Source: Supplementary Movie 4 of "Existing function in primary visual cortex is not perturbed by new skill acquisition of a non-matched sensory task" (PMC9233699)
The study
The authors couple the activity of six primary visual cortex (V1) neurons in awake, head-fixed mice to the pitch of a sound, reward a chosen activity pattern with water, and ask how this training affects V1.

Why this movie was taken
It is an example trial from the last training session; companion movies show earlier sessions. Excitatory neurons express the calcium sensor GCaMP6f (grey scale, brighter when calcium rises), filmed by two-photon imaging in the dark. Yellow circles are not labelled in the frames; their number matches the six neurons driving the sound. Three raise the control signal when active and three lower it; which circle is which is not marked. A trial lasts up to 10 s, after a still period of at least 1 s. Imaging was at 15.5 frames per second; only frame numbers (000 to 186) are printed, and it is not stated that every frame is shown. Which mouse is not stated. No scale bar; the full imaged field was 620 × 504 µm, but this view may be cropped.

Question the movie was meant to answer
Which cells, inside and outside the circles, change in brightness during the trial, and when?

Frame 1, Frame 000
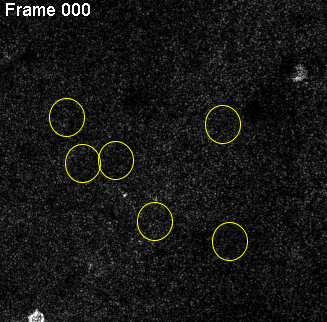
Excitatory neurons of mouse V1 are being filmed as they fire, or stay silent, in the dark. When such a neuron spikes, voltage-gated channels let calcium into its soma; GCaMP6f binds it and brightens within tens to hundreds of milliseconds, then fades over several hundred milliseconds as calcium is cleared, so brightness is a smoothed trace of recent firing. V1 normally works on input from the eyes through the thalamus, but local recurrent, inhibitory and long-range inputs also drive it without light. Here six neurons, probably the circled ones, set a tone's pitch in two opposing groups of three, and the experiment asks how learning to control them for water reshapes activity in them and their neighbours.

At this moment the local network is mostly quiet. None of the six circles contains a soma standing clearly above the dim, grainy background, which fits low resting calcium and sparse firing in V1. Two uncircled cells are bright, one at the edge of the field and a patchier one beyond the nearest circle; they may have fired recently, or simply hold much sensor or high resting calcium, which one frame cannot separate. A small bright spot between circles is probably a neurite in cross-section, and the darker patches are probably blood vessels.

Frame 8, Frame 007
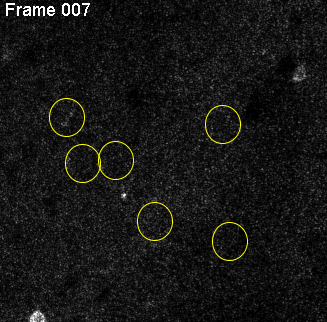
One circled neuron, in the lone circle beside the touching pair, begins a weak calcium rise while the rest of this patch stays quiet. From about frame 005 its circle becomes slightly brighter than the surrounding grain, and the specks at 006 and 007 lie along a notched, soma-sized outline. A few spikes would load this little calcium, too little to fill the cell brightly. The other five circled neurons show no response, so any push on the tone comes from one cell and its direction is unknown.

The two bright uncircled cells persist over these seven frames, about 0.45 s if every frame is shown. In other V1 recordings, GCaMP6f loses half its signal within roughly 150 ms of a single spike, so a response to one spike just before the movie should have faded noticeably by now. These cells are therefore probably firing repeatedly, or carry high resting calcium or much sensor. The patchy cell looks dimmer in the latest frame, but one frame does not establish a decline.

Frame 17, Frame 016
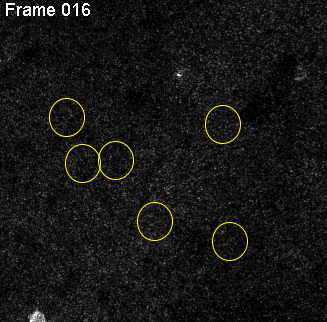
The circled neuron beside the touching pair completes a small calcium transient and recovers. Its weak, notched soma is strongest at about frames 009 to 010 and then fades, with only a trace left at 016. A few spikes followed by clearance would explain it. The other five circled neurons show no rise.

Outside the circles, the small spot, probably a neurite, stays bright to 010 and then decays, with little left by 016. Another spot jumps up at 014 and peaks at 016, with a faint halo beside it, so it may be a process or the margin of a cell that has just become active.

The patchy neuron loses more than half its signal across the interval, which fits calcium clearance as its firing slows and argues against a fixed high sensor load. The vessels and other fixed dark landmarks hold steady meanwhile, so a change of focus is unlikely to explain these opposite courses. The edge cell brightens further near 010, probably with extra spikes, and is only slightly dimmer at 016.

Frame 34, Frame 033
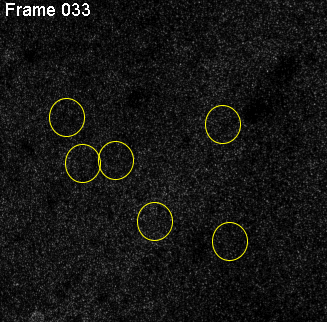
The uncircled neurons that were active earlier fall quiet, leaving this patch of V1 with almost no visible calcium signal. Over about 1.1 s, if every frame is shown, the edge cell dims smoothly from about frame 015 to a faint soma by 033, halving about every 0.4 s. Its rounded outline stays in place and the vessels and other fixed landmarks do not change, so calcium being pumped out after firing slows or stops explains this better than loss of focus. Abundant sensor alone, suggested earlier, cannot explain its brightness. The fade is slower than GCaMP6f's decay after one spike, so firing probably tapered off or followed a large calcium load.

The patchy neuron also fades into the background. The second small spot is weaker by 019, holds to about 024 and is gone by 031, so it was not the start of a lasting response.

The circled neuron beside the touching pair is back at rest by about 020, and the other five show no rise. The network's quieting could reflect inhibition or weaker excitatory drive, which these frames cannot separate.

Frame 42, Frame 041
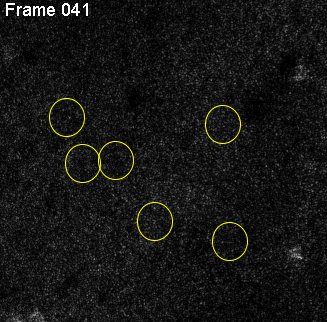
Several uncircled excitatory neurons begin firing close together, ending the lull, while the six circled neurons show no calcium rise. One is the patchy neuron seen at the start, which lies beside the dark, probable blood vessel. It lifts off at about frame 038, a compact neuron beyond one circled cell follows at 039, and both are clear by 041. A cell cut off by the field's border, next to the edge cell, is active from about 037, and the edge cell itself turns up last, at 041.

Each rise takes about 0.2 to 0.3 s if every frame is shown, which fits GCaMP6f filling during a short burst of spikes. Onsets within about four frames could reflect shared recurrent or long-range input reaching the cells at slightly different times, though one coincidence cannot show it. The vessels and other dark landmarks hold steady from 033 to 041, so a small axial shift bringing already bright cells into focus is unlikely.

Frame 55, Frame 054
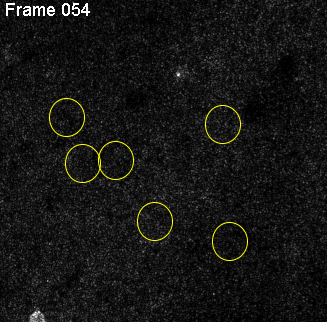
The uncircled neurons that brightened together now diverge: the vessel-side cell and the compact cell beyond one circled neuron return towards rest while the edge cell keeps accumulating calcium. The vessel-side neuron is brightest around frames 042 to 045 and essentially gone by 052, and the compact cell fades over a similar period. Both halve in about 0.3 s, if every frame is shown, which fits GCaMP6f releasing calcium after a short burst.

The edge cell instead climbs in steps, with a jump at 046 and another at 050, and is about a quarter dimmer by 054. Such steps suggest successive bursts, each adding calcium before the last is cleared. The cells may therefore share an input at onset, with the edge cell driven for longer. Fixed landmarks stay in place throughout, so movement does not explain these opposite courses.

The small spot that flashed at 014 to 016 lights up again at 054, in the same place and with the same faint halo. It is probably the same neurite or cell margin firing a second time. The six circled neurons show no clear calcium rise.

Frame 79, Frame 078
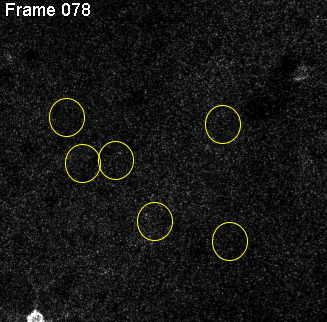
The edge cell goes through a full cycle: it clears the calcium it had built up, falls almost silent, then fires a strong new burst. Its soma dims from 054 to near background by 066, about 0.8 s if every frame is shown, and is still faint at 074. By 078, within about 0.26 s, it is brighter than at 054, with a short process, probably a dendrite, now visible above the soma.

The vessel-side neuron recovers too, in two stages. It rises weakly at about 067 to 073, together with a slight rise in the compact neuron beyond the circled cell and in the cell cut off by the border. It then climbs again with the edge cell at 076 to 078, while the compact neuron stays quiet. Shared input is therefore possible, but it does not recruit the same set of cells each time.

The returning small spot decays after 055, flickers once more near 066 and disappears by 070 without becoming a full soma, so a neurite or the margin of an out-of-plane cell seems likely. The circled neurons show no clear response.

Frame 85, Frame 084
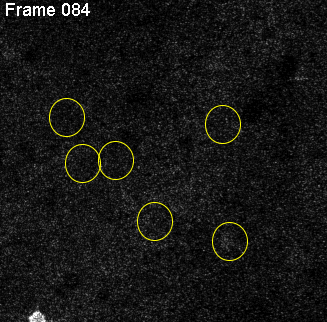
The two co-active uncircled neurons part again: the one beside the probable vessel clears its calcium while the edge cell holds its load. The vessel-side neuron peaks at 079 as a small, fairly complete soma, dims from 080 and is only a trace by 084. A fall over about 0.3 s, if every frame is shown, fits GCaMP6f decay after a brief burst. The edge cell stays bright throughout, with a short process, probably a dendrite, rising from its soma, so it is probably still spiking or clearing a larger load. This repeats the divergence after 041 and fits shared drive that lasts longer in the edge cell. The background texture changes slightly near 084, so tissue movement may contribute a little to the vessel-side fade.

A second circled neuron, the one nearest the compact uncircled cell, begins to load calcium. Its circle lifts off the grain at about 082 and holds a faint, diffuse, soma-sized patch by 084. This gradual start fits a few spikes, but it is still too weak to say how much the cell is firing.

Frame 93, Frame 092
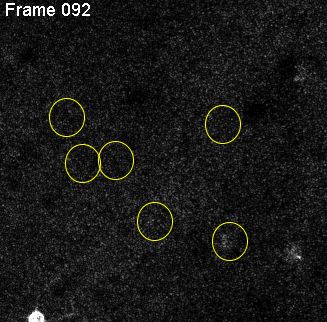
The second circled neuron now carries a sustained but weak calcium signal, probably from sparse, repeated spikes. The faint patch at 084 jumps at 085, weakens at 087, then stays soma-sized through 092. Lasting about half a second, if every frame is shown, it outlives the expected decay after one spike. Its group is unmarked, so its push on the tone is unknown. The other five circled neurons, including the one that responded weakly near the start, show no clear response.

Beyond it, the compact uncircled neuron that fired around 040 lights up again, faintly at 090 and strongly by 092, with a bright speck. The vessel-side neuron, its partner at 040, starts to rise at 092 too. The edge cell remains very bright, its processes now clearer, so it is probably still spiking.

Activity is thus spreading across several cells, and the compact and vessel-side neurons again start within a frame or two of each other, which fits a shared input. The background texture also changes briefly in this interval, so a small tissue shift could contribute.

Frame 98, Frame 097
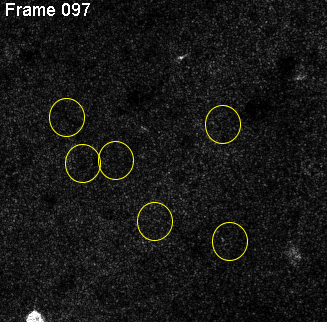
The second circled neuron to respond falls quiet again: its weak soma signal fades steadily from about 091, is hard to see by 094 and leaves only specks at 097. It halves in roughly 0.2 s, if every frame is shown, as expected of GCaMP6f once spiking stops after a small calcium load. The other five show no clear response, so visible drive on the tone has lapsed.

Outside the circles, the vessel-side neuron's return is real: it strengthens at 093, then dims to a partial patch, fitting another brief burst. The compact neuron beyond the circled cell peaks at 095 and then loses its bright speck but keeps a diffuse soma, while the edge cell stays very bright, probably still firing.

A thin neurite appears by 096 and brightens at 097, with a fainter streak near the paired circles. These could be calcium entering active processes. The edge cell's processes fade from view as its soma shifts slightly, so tissue movement may contribute, and their earlier clarity was weak evidence for continued spiking.

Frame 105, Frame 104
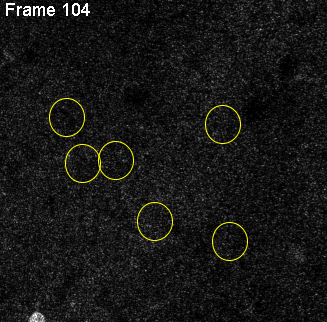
The uncircled neurons that were active together now stop firing almost in step, and this patch of V1 slides back toward quiet over about 0.45 s if every frame is shown. The thin neurite turns down at 099, the vessel-side neuron and the edge cell at about 100, and the compact neuron beyond the circled cell drops again at 101. Their signals then disappear at different times: the neurite is faint by 100, the vessel-side and compact cells are traces by 104, and the edge cell is still the brightest object, about three fifths of its level at 100. Calcium load explains much of this spread, since the edge cell starts from by far the largest signal, and small compartments in other neurons also clear calcium faster than somata. The edge cell's display is partly saturated until about 102, which hides how early it begins to fall.

A near-simultaneous downturn in separate cells fits withdrawal of a shared drive or rising inhibition, which these frames cannot separate. The edge cell dips slightly outward at 103 and 104, so movement may add a little to its dimming. The six circled neurons show no clear calcium rise, so neither group is visibly pushing the tone.

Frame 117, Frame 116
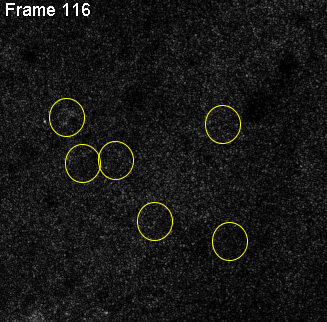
The circled neuron beside the touching pair, which responded weakly near the start, begins to fire again as the uncircled cells finish clearing their calcium. It stays within the grain through 112, shows a few specks at 114 and becomes a patchy, soma-sized rise by 116, with the same notched outline as before. An onset within about 0.26 s, if every frame is shown, fits a few spikes, but persistence is needed to show more. A compact spot just outside that circle is bright at 113 and 114 and weaker at 116, perhaps a neurite whose small volume clears calcium quickly. Any push on the tone remains of unknown direction.

The edge cell dims steadily from 106 to a faint glow at 116, halving about every 0.35 s, while its neighbours' traces disappear. This smooth loss, nearly in place, favours calcium clearance after a long burst. Two small spots near the edge cell flash in turn, one at about 105 to 107 and another from 107 that peaks at 113, so not every process quiets with it. The other five circled neurons show no clear response.

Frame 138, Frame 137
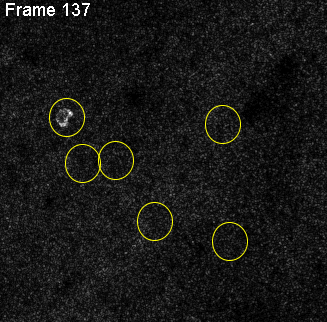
The circled neuron beside the touching pair now fires strongly and almost alone, giving the clearest response of any circled cell so far. The weak rise at 116 falls by more than half at 118 but does not quite vanish. Calcium then builds from about 121, forms a ring by 126, strengthens at 130, dips to 134 and jumps at 137. The dark centre fits GCaMP6f kept out of the nucleus. Nearly a second of activity, if every frame is shown, with a dip and recovery, suggests successive bursts that add calcium before the last load is cleared. The background texture drifts a little over the same period, so a small change of focus could add to the slow build, though not to the sharp step at 137.

The other five circled neurons show no clear response. The edge cell's glow keeps shrinking and is near its floor by about 130, but that is the tail of calcium left by firing that ended near 100, well before this cell's main rise. This cell therefore seems to receive drive the others do not share. It should push the tone one way with little visible opposition, but the direction is unknown, and one trial cannot show that training caused this.

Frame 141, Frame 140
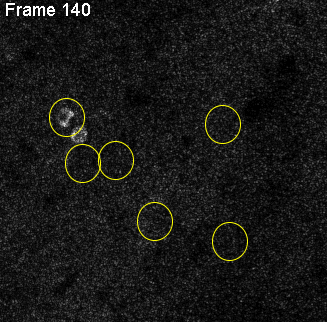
The circled neuron beside the touching pair is no longer active alone: an uncircled neuron pressed against it begins a burst of spikes. The neighbour is within the grain at 138, a faint haze at 139 and a clear, speckled soma by 140. A rise over about 0.13 s, if every frame is shown, fits GCaMP6f binding calcium as it enters during several closely spaced spikes. The circled neuron stays bright to 139 and has lost about a quarter of its signal at 140, so it is probably starting to clear calcium while its neighbour loads.

The circled cell's slow activity began more than a second earlier without recruiting the neighbour. Its latest sharp step, however, came at 136 to 137, only about 0.2 s before the neighbour's. Recurrent excitation from that burst, or a shared input reaching the two cells slightly apart, could explain the short lag, as could coincidence. This qualifies my suggestion that the circled cell is driven alone. The two somata have separate outlines, and only the neighbour brightens at 140, so spill-over of signal is unlikely. The other five circled neurons show no clear response.

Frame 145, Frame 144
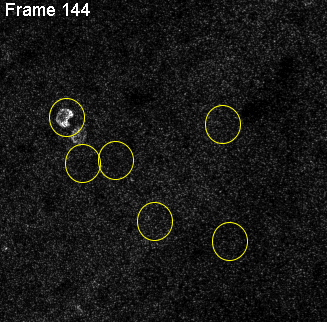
The circled neuron beside the touching pair fires a new burst before its last calcium load is cleared, while its uncircled neighbour slowly recovers. The circled soma keeps dimming to frame 142, so the clearance suspected at 140 was real but brief. It then nearly doubles at 143 and is brighter still at 144, its highest level so far. A rise within about 0.13 s, if every frame is shown, fits several closely spaced spikes adding to leftover calcium.

The neighbour stays bright to 141, then loses about a fifth to a third of its signal by 144 and looks more ring-like, as expected of GCaMP6f in the first few hundred milliseconds after a short burst. It does not join the new rise, which argues against tight coupling or a persistent shared drive.

The other five circled neurons show no clear response, so this cell's push on the tone, direction unknown, is probably growing unopposed.

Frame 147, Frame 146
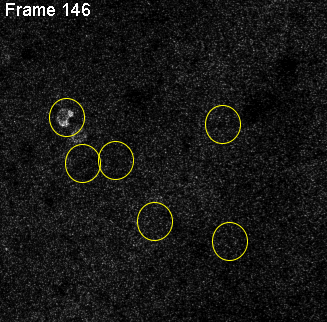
The circled neuron beside the touching pair stops gaining calcium and starts to clear its latest burst. Its soma is slightly dimmer at 145 and clearly dimmer at 146, about two thirds of its level at 144, and it keeps its place and its notched outline, with the strongest signal left in two patches of the rim around a darker interior. Extrusion by membrane pumps and exchangers, uptake into internal stores and calcium release from GCaMP6f would produce this once spiking slows. The fall is spread over two frames, about 0.13 s if every frame is shown, which is fast for this sensor after a burst but near its known limit.

The uncircled neighbour continues its recovery without a second burst and is a little over half as bright at 146 as at its peak. The other five circled neurons show no clear response. The push on the tone that I described as growing has therefore probably passed its peak, though this cell has dipped and recovered before.

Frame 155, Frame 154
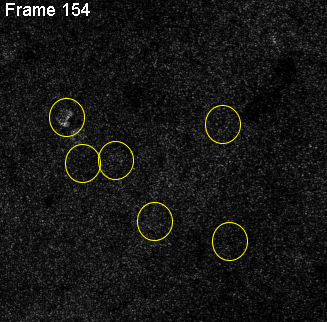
The circled neuron beside the touching pair now clears much of its calcium, after a delay that suggests a little more spiking. Its soma keeps its brightness from frame 146 to 150, with a small rise at 149, then dims from 151 to a weak, notched soma at 154, about half its level at 150. The decline I saw starting at 145 therefore stalled. A few extra spikes could have topped up the calcium before extrusion and buffering won. The later fall, over about 0.25 s if every frame is shown, fits GCaMP6f decay once firing slows.

The uncircled neighbour keeps fading, to about a third of its peak by 152, and a faint soma remains at 154. The right-hand cell of the touching pair shows a weak, diffuse rise that grows from about 148 to 153 and 154. It stands just above the grain, so this neuron may be firing a few spikes, or neuropil around it may be active. A small spot beyond the end of the vessel also appears at 153 and 154. The first cell's push on the tone is probably waning, and the other four circled neurons show no response.

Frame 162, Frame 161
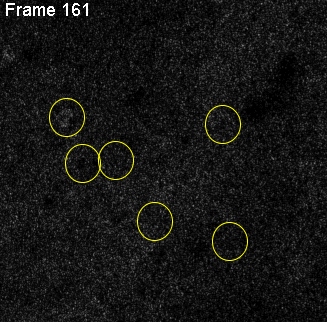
The circled neuron beside the touching pair falls close to rest, ending the strongest response of any circled cell so far. It does not decay smoothly: the notched soma holds at 155 and 156, brightens briefly at 157, then dims through 160 to a diffuse haze by 161. With GCaMP6f's fast decay, a hold of about a third of a second with a small rebound, if every frame is shown, probably means a few late spikes kept replacing calcium as pumps and exchangers removed it.

Its uncircled neighbour brightens slightly at 155 and then sinks almost into the grain by 161. The weak haze in the right-hand touching cell fades by 158, so if it was firing it was only a brief, sparse episode. The small spot beyond the end of the vessel peaks at 155 and is faint after 157, so it was a short flash. A weak patch at the field's edge at 161 is too brief to call firing. Visible drive on the tone has nearly lapsed; withdrawn excitation or inhibition could both explain this.

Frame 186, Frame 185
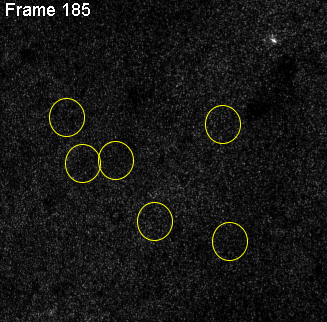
The circled neuron beside the touching pair produces one last weak calcium rise before it reaches rest. Its haze is almost gone at 163 and 164, returns from 166 as a notched soma that is clearest at about 170 to 173, and is lost in the grain by about 180. A few further spikes would reload this little calcium. The uncircled neighbour shows a faint rise over about the same frames, 169 to 174, so the two cells may share weak input here. The other five circled neurons show no clear response, leaving no visible drive on the tone at the end.

Elsewhere, the small process beyond the far end of the probable vessel, which flashed briefly around 155, becomes active again. It is faint from 177, climbs through 183, then jumps at 184 and is a bright, slightly elongated spot with a dim halo at 185. This gradual start and sharp rise fit a few spikes followed by a burst filling a small compartment, probably a neurite or the margin of a cell just out of the plane.

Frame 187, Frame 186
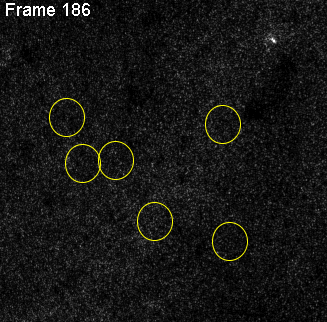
This patch of V1 ends the movie nearly silent, with no visible change in the six circled neurons over one frame, about 65 ms if every frame is shown. The grain in the touching pair shifts slightly, but no soma forms. The small process beyond the far end of the probable vessel keeps its bright spot and halo in the same place, so its signal at 185 was not grain. One more frame is too short to show whether it is still loading calcium or starting to clear it.

Across the movie, the circled neuron beside the touching pair responded repeatedly, weakly at about 005 to 016 and strongly from about 121. A second circled neuron responded weakly around 083 to 095, and the right-hand touching cell showed at most a marginal rise near 153. Several uncircled cells fired at other times. If every frame is shown, the movie lasts about 12 s, longer than a 10 s trial, so I should not have assumed that activity, or its absence, drove the tone throughout.

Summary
Excitatory V1 neurons admit calcium when they spike, GCaMP6f brightens, and pumps and exchangers then clear the load, so brightness is a smoothed record of firing. Six neurons, probably the circled ones, set the tone in two opposing groups. Times assume every frame is shown.

The edge cell and the vessel-side (patchy) cell were bright at the start and faded by about 2.1 s, while the circled neuron beside the touching pair gave a weak transient at about 0.3 to 1.0 s. The vessel-side cell, a compact cell beyond one circled neuron and then the edge cell rose from about 2.5 s, and the edge and vessel-side cells again by 5.0 s. A second circled neuron responded weakly at about 5.4 to 6.1 s. The active uncircled cells turned down almost together near 6.4 s. The circled neuron beside the touching pair then built calcium from about 7.8 s in successive probable bursts, peaked at 9.3 s, and had a last weak rise near 11 s. A neighbour joined at about 9.0 s and faded by about 10.4 s. The patch ended nearly silent. Activity was sparse and passed between a few cells, under drive and inhibition not seen here.

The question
Partly answered. Inside the circles, the neuron beside the touching pair brightens weakly at 005 to 016, briefly at 114 to 117, strongly from 121 to about 161, and weakly again at 166 to 176. A second, the one nearest the compact uncircled cell, brightens weakly at 083 to 095. The right-hand touching cell has a marginal rise near 148 to 155. The other three show no response. Outside, the edge cell is bright at 000 to 025, 041 to about 060 and 076 to about 112; the vessel-side cell at 000 to 015, 039 to 050, weakly near 070, 077 to 083 and 092 to 102; the compact cell at 039 to 052 and 091 to 105; the neighbour at 139 to about 160; small spots, probably neurites, at 000 to 014, 014 to 024 and again 054 to 060, 096 to 100, 105 to 118, and 184 to 186. Very weak responses could be lost in grain. The vessels and other landmarks stay in place, so movement explains little before frame 080; small texture changes near 084 and from 108 to 144 leave some doubt there. Group identity, trial limits and reward time are unmarked. In the companion trials from session 1 and an intermediate session, the circled cell at the matching position is also the strongest circled responder, so its activity here is not by itself evidence of training.

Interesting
First, the edge cell's glow reaches its floor just as the circled neuron forms its ring, which looks like a handover. The glow is only calcium decay, halving about every 0.35 s from frame 100, so the edge cell probably stopped firing more than a second before the main circled rise. Direct competition through inhibition is therefore not needed; a change in behavioural state or in shared input could do it. Confidence is moderate. Deconvolved activity over many trials, with pupil and locomotion, would test it.

Second, the neighbour rises about 0.2 s after the strong responder's sharp step at 136 to 137, but does not join its next burst at 143 to 144. Occasional recurrent or shared excitation could explain one pairing; coincidence could too. Confidence is low. Single-cell stimulation of the responder with neuropil-corrected, multi-plane imaging would help.

Third, the vessel-side and compact cells start within about a frame of each other at 040 and 091 to 092, yet only the vessel-side cell rises with the edge cell at 078. Overlapping but different shared inputs could explain this. Confidence is moderate for the pattern, low for the cause. Onset statistics over many trials, with a calcium-insensitive marker for movement, would separate these.

